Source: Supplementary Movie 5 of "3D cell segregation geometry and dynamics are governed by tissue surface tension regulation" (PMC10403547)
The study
The authors mix two vertebrate cell types in suspension, film them in 3D culture, and test how the actomyosin contractile system affects how the cells aggregate and arrange themselves. They use fish keratinocytes, human cell lines and zebrafish germ layer progenitors.

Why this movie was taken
It is one of the basic, untreated recordings, here for the zebrafish pair. Embryos were induced to form only ectoderm (lefty1 mRNA) or only mesoderm (cyclops mRNA), dissociated at sphere stage (4 hpf), and the cells mixed in about equal numbers in a non-adherent agarose microwell (800 µm wide, about 3000 cells). Red: ectoderm cells, nuclei labelled with histone H2A-mCherry. Green: mesoderm cells, nuclei labelled with histone H2B-EGFP. Single panel, conventional epifluorescence on an inverted microscope (10x objective), so out-of-focus light is included. One frame every 10 min; the printed clock gives time after mixing, from 0.5 h to 18.0 h. Scale bar 100 µm.

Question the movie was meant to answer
How, if at all, do the positions of the two cell types and the overall shape of the cell group change over time after mixing?

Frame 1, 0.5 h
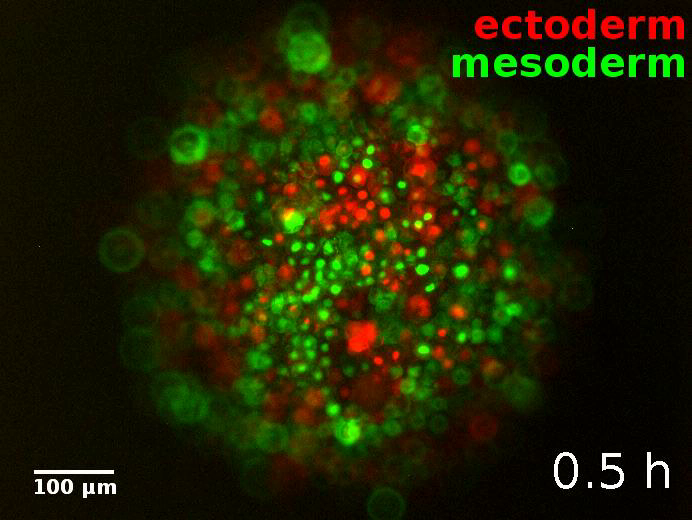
Two populations of zebrafish germ layer progenitors have settled into a non-adherent well, where they can hold on only to one another. Nodal signalling sets their fates: lefty1 blocks it, giving ectoderm (nuclei carrying H2A-mCherry), while the Nodal ligand cyclops drives mesoderm (H2B-EGFP). Such cells normally bind through cadherins, while cortical actomyosin resists or reshapes their contacts. In earlier zebrafish work, ectoderm had the higher cortical tension and sorted to the inside, with mesoderm around it. The test here is whether dissociated cells can compact and rearrange by themselves, with no embryo to guide them.

At 0.5 h they form a loose, roughly round field about 550 µm across, with a ragged margin and stray cells beyond it, so no cohesive tissue surface has formed. Both nuclear labels occur from centre to edge, and neither type has a core or a rim. The mixture is patchy, though: ectoderm nuclei gather in one central group beside a mesoderm-rich area. This could reflect uneven mixing or early like-to-like adhesion; one frame cannot tell. The few large, bright ectoderm bodies are probably undissociated clumps or damaged cells. The blurred rings at the periphery are defocused nuclei, probably resting higher on the well's floor, not enlarged cells.

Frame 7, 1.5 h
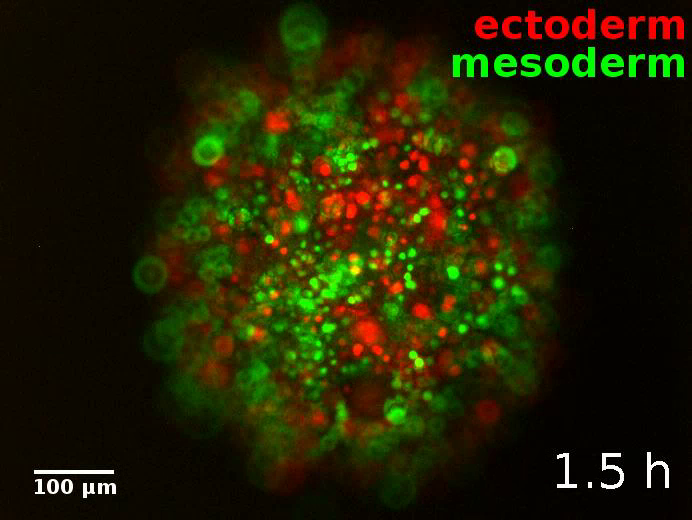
The cells have begun pulling together into a cohesive mass, while the two types stay intermixed. Several cells at opposite flanks move steadily inward by about 20–35 µm over the hour, though those at the other two ends barely move, so the outline narrows slightly without rounding up. Neighbours are probably extending cadherin contacts and drawing closer through cortical contractility; settling down the well's floor could contribute.

Inside, mesoderm nuclei that lay apart in the mesoderm-rich area now crowd into a denser central cluster, and a smaller mesoderm knot forms at the far side of the ectoderm patch. Ectoderm does not tighten in the same way; its central group looks more dispersed, with small ectoderm groups scattered among mesoderm. This favours local like-to-like grouping, at least for mesoderm, over purely uneven mixing, although nuclei moving through focus could exaggerate it. Both types still reach the margin, so no inside–outside order has emerged: compaction is under way before any clear sorting.

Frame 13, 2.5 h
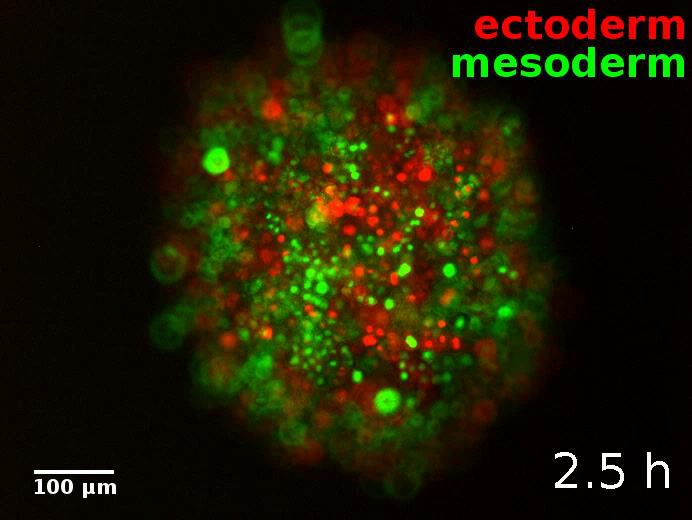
The aggregate keeps compacting slowly, and cells regroup locally without yet layering. Cells on one flank, and at a few other marginal sites, move inward by another 15–30 µm at a steady pace, while the protruding mesoderm cells at one end hardly move. This uneven, gradual gathering fits neighbours strengthening contacts and pulling on one another, though slipping down the well's floor would look similar. Two large mesoderm bodies near the margin brighten as they come into focus, so this need not mean more reporter.

Inside, the crowded mesoderm cluster loosens into a broader, elongated patch of separate nuclei, so last hour's tightening is weaker evidence for lasting like-to-like adhesion than I suggested. Ectoderm nuclei in the central group instead draw into a tighter clump by about 2 h and stay close, possibly the start of an ectoderm domain. Changes in depth could contribute to both. Both types still occupy the margin, so no inside–outside order has appeared.

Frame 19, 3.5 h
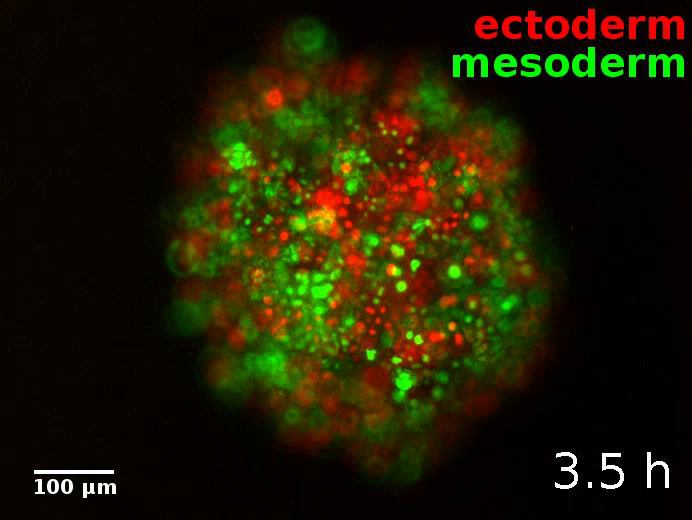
Compaction continues, but the clearest event is the break-up of two large mesoderm bodies near opposite margins. Each is a smooth sphere about 30 µm across at 2.5 h, becomes lobed by about 2.8 h, then persists as a cluster of bright granules carried inward about 25–35 µm. Apoptotic nuclear fragmentation is probable, perhaps in abnormally large cells; a cell clump loosening or coming into focus is less likely but possible without a death marker. Zebrafish cells are known to become competent for apoptosis around early gastrulation, close to their likely age here. I earlier put these bodies' brightening down to focus, but it may also have reflected changes preceding fragmentation.

One flank draws in by roughly 20 µm while the opposite flank barely moves, so contraction remains uneven. Ectoderm nuclei gather into somewhat more continuous patches, and mesoderm nuclei crowd together again beside the central ectoderm clump. Local like-to-like grouping may be growing, but both types still occupy the margin, with no inside–outside order.

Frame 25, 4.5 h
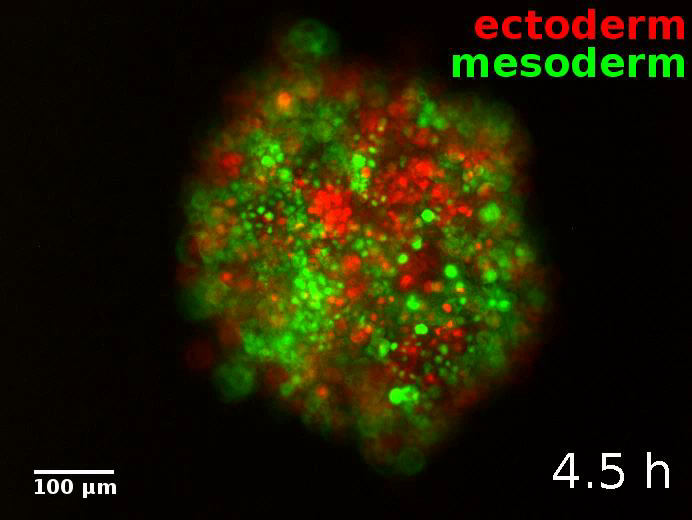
Like cells are now gathering into more distinct domains while the aggregate goes on compacting. The central ectoderm clump fills out into a compact cluster of touching nuclei. Mesoderm signal overlapping its edge persists to about 4.2 h, then largely disappears, so mesoderm cells may have been squeezed out, or simply lay at another depth and moved out of focus. A second ectoderm patch nearby becomes more continuous, and mesoderm forms a broader band from beside the clump toward one flank. Stronger cohesion and cortical tension among ectoderm cells would produce such clustering, but neither is measured here.

One flank draws in by about 20 µm, whereas the protruding mesoderm cells at one end barely move. The two broken-up mesoderm bodies diverge: one loosens, its granules becoming harder to follow, while the other condenses into a few bright lumps by 4.3 h, consistent with dying-cell debris. Both types still reach the margin, so this is local sorting without layering.

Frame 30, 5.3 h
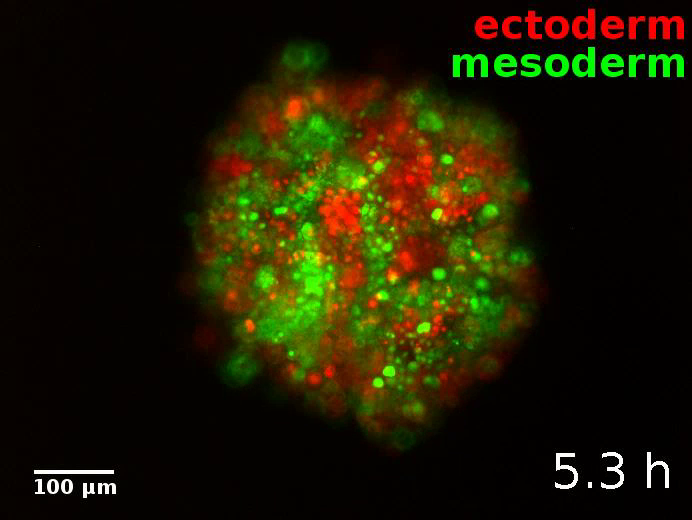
The aggregate is now shortening along its long axis: the protruding mesoderm cells at both ends, one of which long lagged behind, move inward by about 20–30 µm. One flank draws in by roughly 15 µm, while the opposite flank changes little. Contraction may now be transmitted across a more continuous cell mass, though settling down the well's floor remains possible.

Inside, the central ectoderm clump persists throughout, making it more convincing as a cohesive domain, although its nuclei look somewhat more separate by 5.3 h. Mesoderm nuclei become more evident between it and the neighbouring ectoderm patch, so the ectoderm domains have not merged; changes in depth could contribute.

A mesoderm body on the opposite side of the clump from that patch becomes a granular sphere by 4.8 h, then gives way to dispersed specks, probably another fragmenting cell. The earlier bright remnant separates into two lumps by 5.2 h. Both types still reach the margin, without layering.

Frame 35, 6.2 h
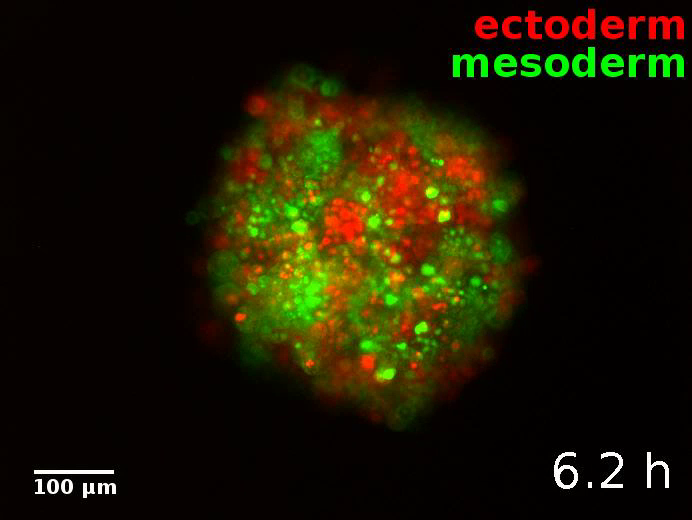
The aggregate keeps shortening along its long axis and is becoming slightly rounder. The mesoderm cells at one end move in by about 25–30 µm, mostly after 5.8 h, while the opposite end draws in by a similar distance, nearly all of it before 6.0 h. A mesoderm cell protruding at one flank fades into the margin from about 5.8 h. Gathering from several sides fits tension spreading through a better-connected mass, though cells slipping down the well's floor could add to it.

The central ectoderm clump stays coherent and ends as a tight cluster of touching nuclei, so its slight loosening at 5.3 h did not last. The mesoderm strand beside it thins to a few nuclei, perhaps as ectoderm contacts exclude them or as they leave focus. The two ectoderm domains still do not merge.

The two bright remnant lumps come back together by 6.0 h, so their separation was temporary; they are probably dead-cell debris carried by moving neighbours. Both types remain at the margin: sorting is still local.

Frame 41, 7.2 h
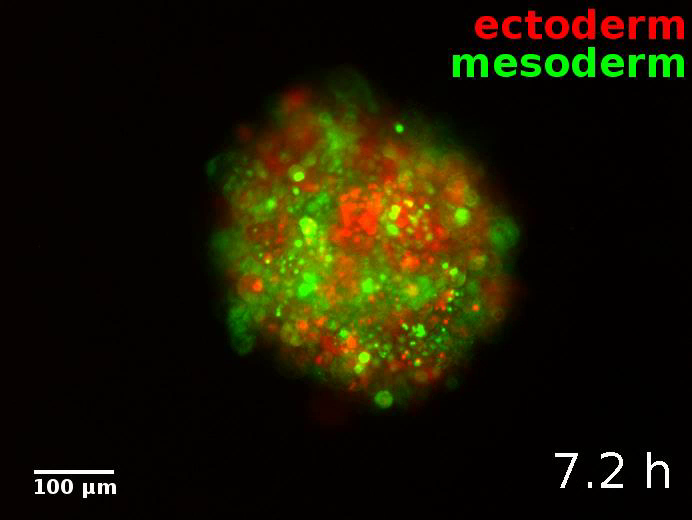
The aggregate keeps contracting while like cells regroup inside it. The protruding end loses about 20–25 µm and one flank a similar distance, whereas the opposite flank draws in less. More nuclei look blurred by 7.2 h, which fits cells piling into a thicker mass as cadherin contacts and cortical tension gather them, although a focus shift could also blur them.

The central ectoderm clump holds together throughout, but its ectoderm neighbour loses its continuous form. Ectoderm nuclei now lie close beside the clump, interspersed with bright mesoderm bodies and specks that build up from about 6.3 h. The domains may be approaching, with mesoderm or its debris between them, but they have not clearly merged.

Near the protruding end, a compact mesoderm body becomes a ring of lumps by 7.0 h and scattered specks by 7.2 h, probably apoptotic fragmentation. Mesoderm is prominent along one flank, but ectoderm still reaches the margin elsewhere, so no layering is established.

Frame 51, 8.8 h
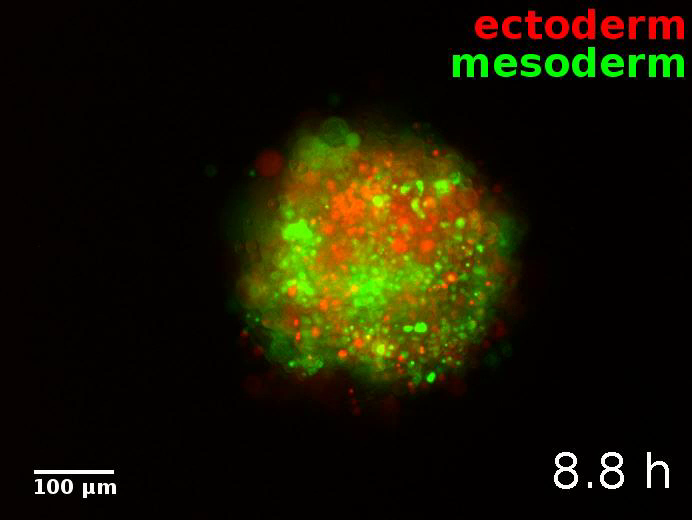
The aggregate rounds up faster, and sorting now extends beyond small clumps. The protruding end retreats by about 50 µm and one flank by about 30 µm, while the opposite flank barely moves, leaving a nearly circular, smoother margin. Cohesion and cortical tension acting like a tissue surface tension would produce this, although neither is measured. A rounded ectoderm cell or small group is left at the edge as the mass retreats, suggesting weak attachment.

The central ectoderm clump loosens and, from about 8.0 h, joins its neighbouring nuclei in a broader ectoderm-rich region; the two domains therefore appear to be merging, though bright mesoderm bodies persist within it. Mesoderm gathers into a band bordering this region on two sides, clearest from 8.0 h. This could be the beginning of envelopment, but ectoderm still reaches the margin, so layering remains incomplete.

Small bright granules are widespread away from the ectoderm region, probably including apoptotic debris from both populations.

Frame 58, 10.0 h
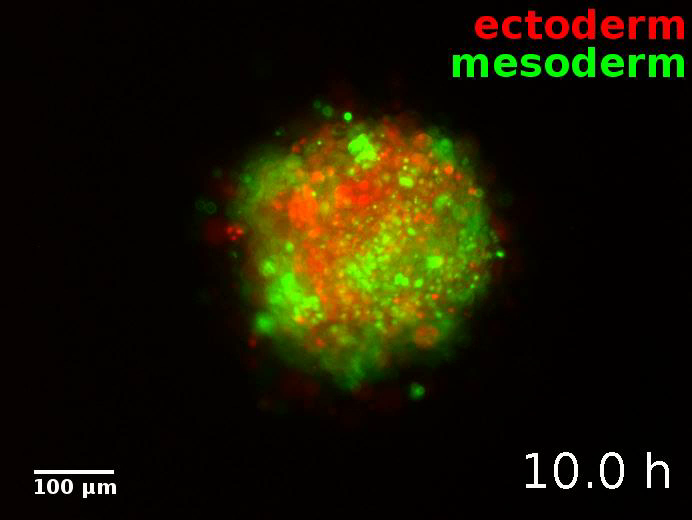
The aggregate is now coherent enough to turn almost as one piece. From about 9.2 h the ectoderm clump, the flanking mesoderm band and a bright mesoderm group at the margin sweep round in the same direction by roughly 30–45°. Cell contacts must therefore carry force across the mass. Uneven contraction or rolling in the non-adherent well probably drives this turn; active collective migration is less likely but possible. The outlying ectoderm body travels round with the mass, so it is probably still tethered, not left behind as I suggested.

Compaction slows, with only slight further narrowing; a notch at the margin at 9.5–9.7 h fills by 10.0 h.

Sorting becomes coarser. Ectoderm extends from the clump into a continuous strip between a broad mesoderm field and the flank mesoderm. Its two brightest ectoderm-rich centres remain distinguishable, so their merger is less complete than I implied. Mesoderm signal lines much of the margin, but ectoderm still reaches it on one side and mesoderm still occupies the middle: envelopment is at most partial, and out-of-focus light obscures the layering.

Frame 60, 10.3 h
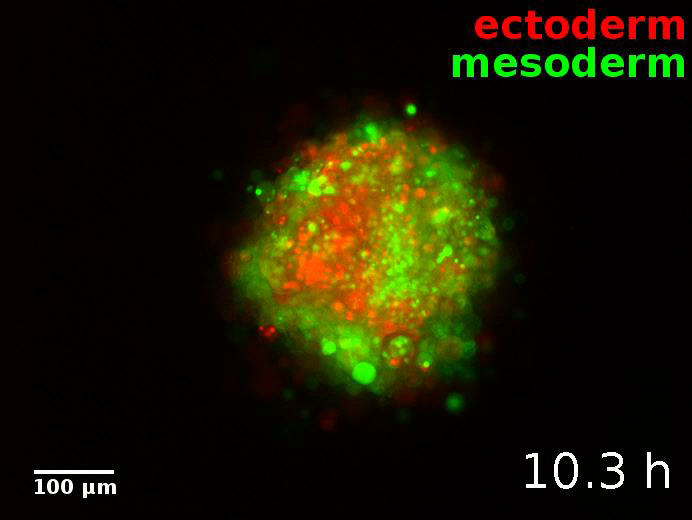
The aggregate turns again, in a sudden jump, and its cells hold their arrangement while it happens. By 10.2 h the ectoderm-rich centres, the flank mesoderm and the bright marginal mesoderm group have rocked back by roughly 10° against the earlier turn; by 10.3 h they and the outlying ectoderm body have swung about 50° forward again, a net gain of roughly 40°. The interior and the outer layer turn by about the same angle, which supports contacts strong enough to transmit force across the mass. A small recoil followed by so abrupt a turn fits a slip or rocking in the non-adherent well, or a release of uneven contractile tension, better than steady collective migration.

At 10.2 h the mass is briefly flattened on one side, and central mesoderm nuclei look streaked; both recover by 10.3 h. Blurring from movement during exposure is likely, though cells could have been transiently stretched.

Sorting itself barely advances: ectoderm stays beside the mesoderm field, and envelopment remains partial. A roughly 40 µm ring enclosing mesoderm granules comes into view near the margin, possibly a dying cell or a small fluid-filled cavity.

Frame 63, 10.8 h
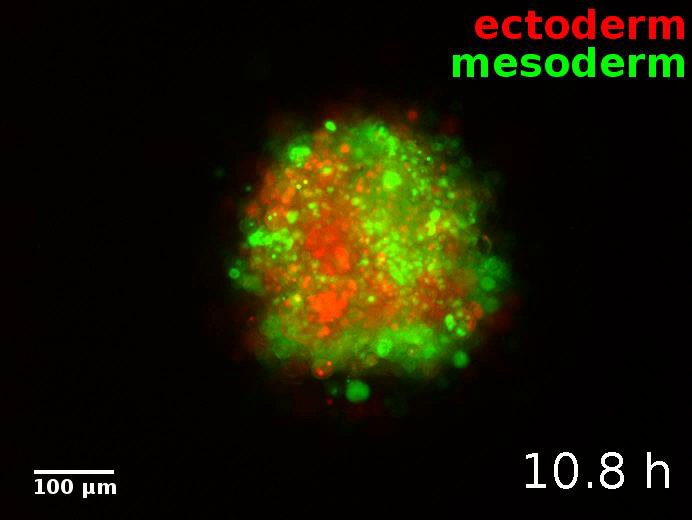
The aggregate goes on turning the same way, by about 30–35°, most of it before 10.7 h, and then slows. The bright marginal mesoderm group, the outlying ectoderm body and the two ectoderm-rich centres travel round together, so contacts still hold the cells in register. A continued, fading turn makes a single abrupt release of tension less complete as an explanation; uneven contraction or rolling in the well could sustain it.

Size barely changes, and sorting advances little. The ectoderm centres look compact and lie side by side, with ectoderm extending from them beneath the mesoderm field. Mesoderm lines several stretches of margin, but ectoderm still reaches the edge and mesoderm still fills much of the interior, so envelopment remains partial.

The ring's outline is lost by 10.5 h while its mesoderm lumps persist and ride round, favouring a dying cell over a cavity. A large mesoderm body appears outside the margin by 10.7 h, perhaps the marginal sphere shed from the mass, though I cannot trace it continuously.

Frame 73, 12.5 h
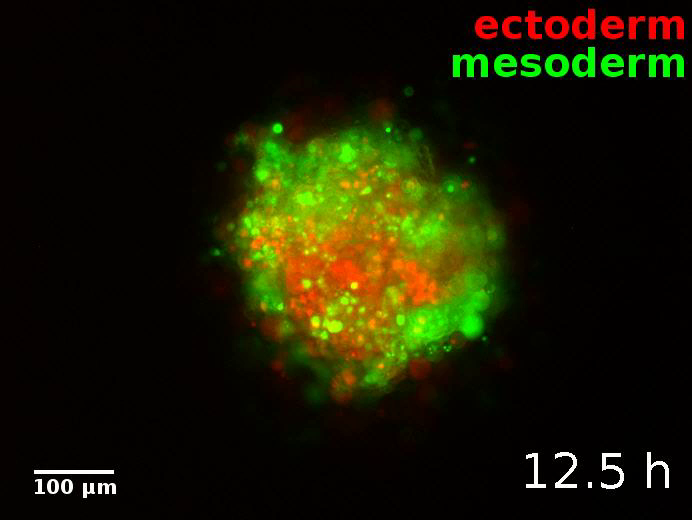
The aggregate has stopped shrinking and is beginning to lengthen, to roughly 375 by 330 µm by 12.5 h, so its cells are now mostly being rearranged within an outline of nearly constant area. It turns by about 20°, mainly by 11.2 h, stays fairly steady, then sweeps round another 35–40° between 12.2 and 12.5 h. The ectoderm centres and flanking mesoderm travel together. Such stop-and-go turning again fits tension building and releasing, or slipping in the non-adherent well. The large mesoderm body outside the margin rides along and ends against the rim, so it was probably tethered, not shed.

Sorting advances modestly. The ectoderm centres stay distinct, but ectoderm nuclei link them into a broad inner domain, and ectoderm's share of the signal near the middle rises. Flank mesoderm tightens, while the central mesoderm field becomes less distinct by 12.2 h, possibly as cells move aside or leave focus. Mesoderm now borders more of the ectoderm, yet ectoderm still reaches the margin in places, and a mesoderm bulge and a notch roughen the outline. Envelopment is growing but incomplete.

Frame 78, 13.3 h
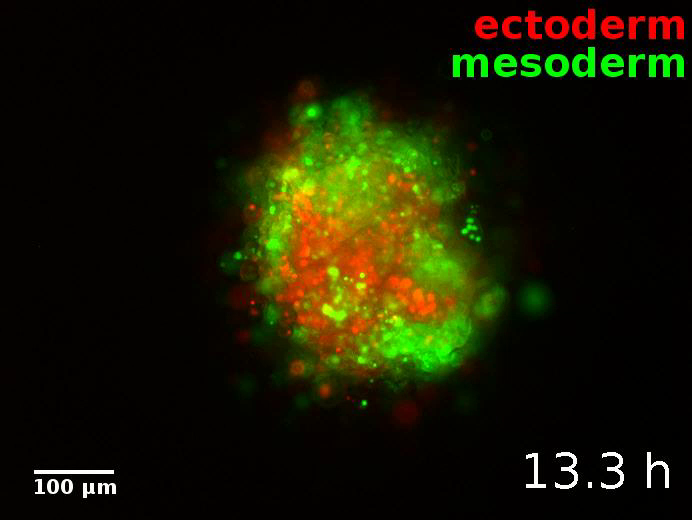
The aggregate reverses its turning and changes shape while ectoderm consolidates inside it. After holding nearly still until about 12.8 h, the ectoderm centres, the flank mesoderm and the granules by the notch all move back the other way by about 25° by 13.3 h, undoing much of the last sweep. A reversal argues against cells steadily migrating in one direction; rolling or slipping in the non-adherent well, or a shift in where the mass pulls, is more likely. The flank beside the earlier notch draws in, mostly after 13.2 h. The notch deepens and the mass becomes longer than wide. Uneven cortical tension could produce this, though tilting of a non-spherical mass would also narrow its outline, so I cannot yet call it renewed compaction.

From about 13.0 h, ectoderm nuclei form a more continuous strip along one side of the inner domain, with a thin mesoderm band outside it. The compact ectoderm centre opposite persists beside dense flank mesoderm. This favours partial envelopment, although bright mesoderm bodies remain within the ectoderm and the broad mesoderm field still reaches inward.

Near the notch, a mesoderm body gives way to granules by 12.8 h, probably an apoptotic cell being excluded. The tethered mesoderm body leaves the rim by 13.3 h, when a defocused body lies outside, so it may have detached after all.

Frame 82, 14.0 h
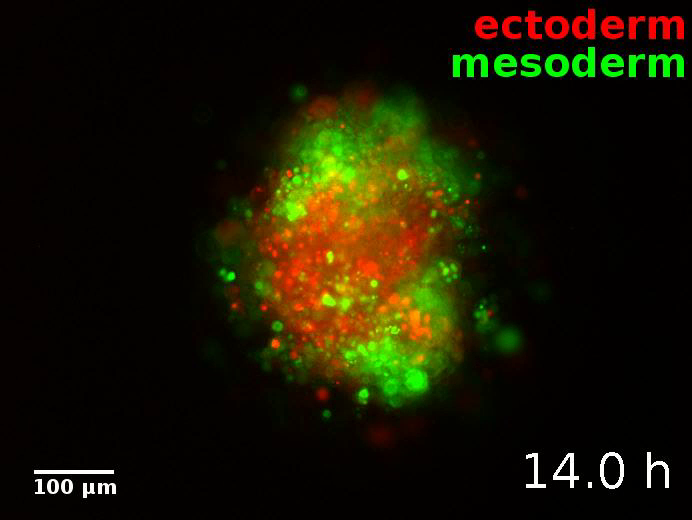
Ectoderm now reads less like an enclosed core and more like a broad belt between two mesoderm caps. The aggregate keeps turning slowly in its new, reversed direction, by about 15–20°. The thin mesoderm band on one flank is carried round faster than nearby interior bodies and gathers into a denser clump by 13.8 h, leaving ectoderm nuclei close to the margin. Ectoderm signal also spreads across the former mesoderm field toward the notch. My last note's case for envelopment is therefore weaker here: mesoderm may be retracting through its own cohesion, though a tilt could expose a different face.

The mass stays elongated, with no clear further compaction. The granules beside the notch move back against the rim, so that dying cell was not fully expelled. The mesoderm body at the nearby rim becomes granular by about 13.8 h, probably another fragmenting cell. The defocused body outside travels round with the mass, favouring a tether over detachment. In the opposite cap, a bright mesoderm sphere emerges by 14.0 h, possibly a rounding, dying cell or one entering focus.

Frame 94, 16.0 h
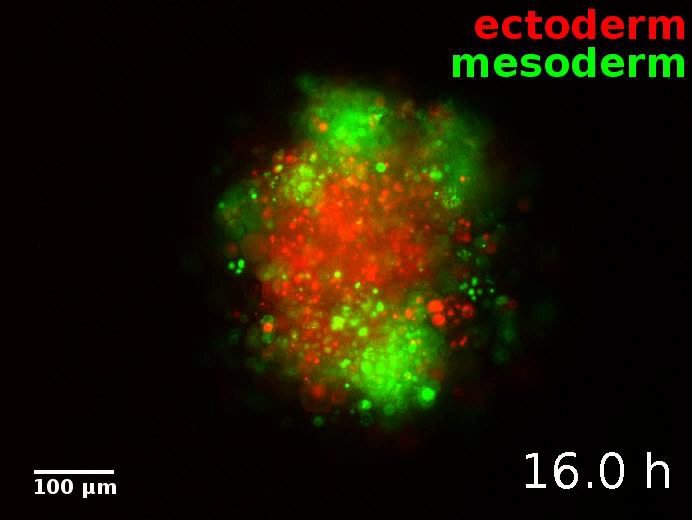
Sorting sharpens while the turning almost stops: ectoderm gathers into a more continuous central domain, and mesoderm separates into distinct lobes around it. Mesoderm between ectoderm nuclei thins, with one bright interior body shrinking by 14.7 h, probably a dying cell or one leaving focus. From about 14.7 h the broad mesoderm cap splits along a deepening cleft into two lobes, which bulge outward as the opposite cap condenses, lengthening the aggregate by roughly 30 µm.

Stronger cohesion within each population than between them could explain this, with mesoderm rounding up instead of spreading over ectoderm; active mesoderm movement is possible. My two-cap belt description was too simple, since dimmer mesoderm also borders one flank. Ectoderm still reaches the margin, so coverage is partial.

Beside the notch, ectoderm nuclei shift outward after 15.3 h and appear as large, bright lumps by 16.0 h, perhaps dying or being excluded. Nearby mesoderm granules also spread apart, consistent with loose apoptotic debris.

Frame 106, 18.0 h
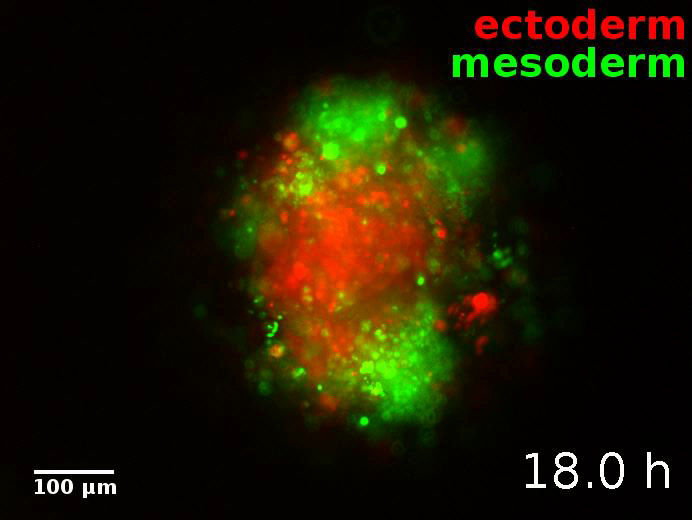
Sorting ends as an ectoderm-rich core with separate mesoderm lobes around it, not a complete shell. The ectoderm domain becomes more continuous, and bright mesoderm bodies at its border with the densest cap shift into that cap, sharpening the boundary. Mesoderm is probably still rejoining its own kind, although defocus also smooths the core by 18.0 h. The neighbouring mesoderm lobes stay separate, and ectoderm still reaches the margin at several sites, so earlier high-tension sorting inward is only partly matched.

The core and caps barely turn, but the mass goes on lengthening by about 25 µm while its width hardly changes, so its outline grows by roughly 8%. Compaction has therefore ended; extending or spreading mesoderm lobes could drive this, though flattening or tilting of the mass would look similar. Between 17.7 and 18.0 h, granular mesoderm remnants on opposite flanks appear displaced around the margin while the caps hold still, suggesting loose attachment.

The large ectoderm lumps beside the notch break up by 16.7 h, move roughly 40 µm outward overall, and draw together into one compact, bright remnant by 17.8–18.0 h, making death and exclusion more likely. A mesoderm sphere brightening in one cap could be dying or entering focus.

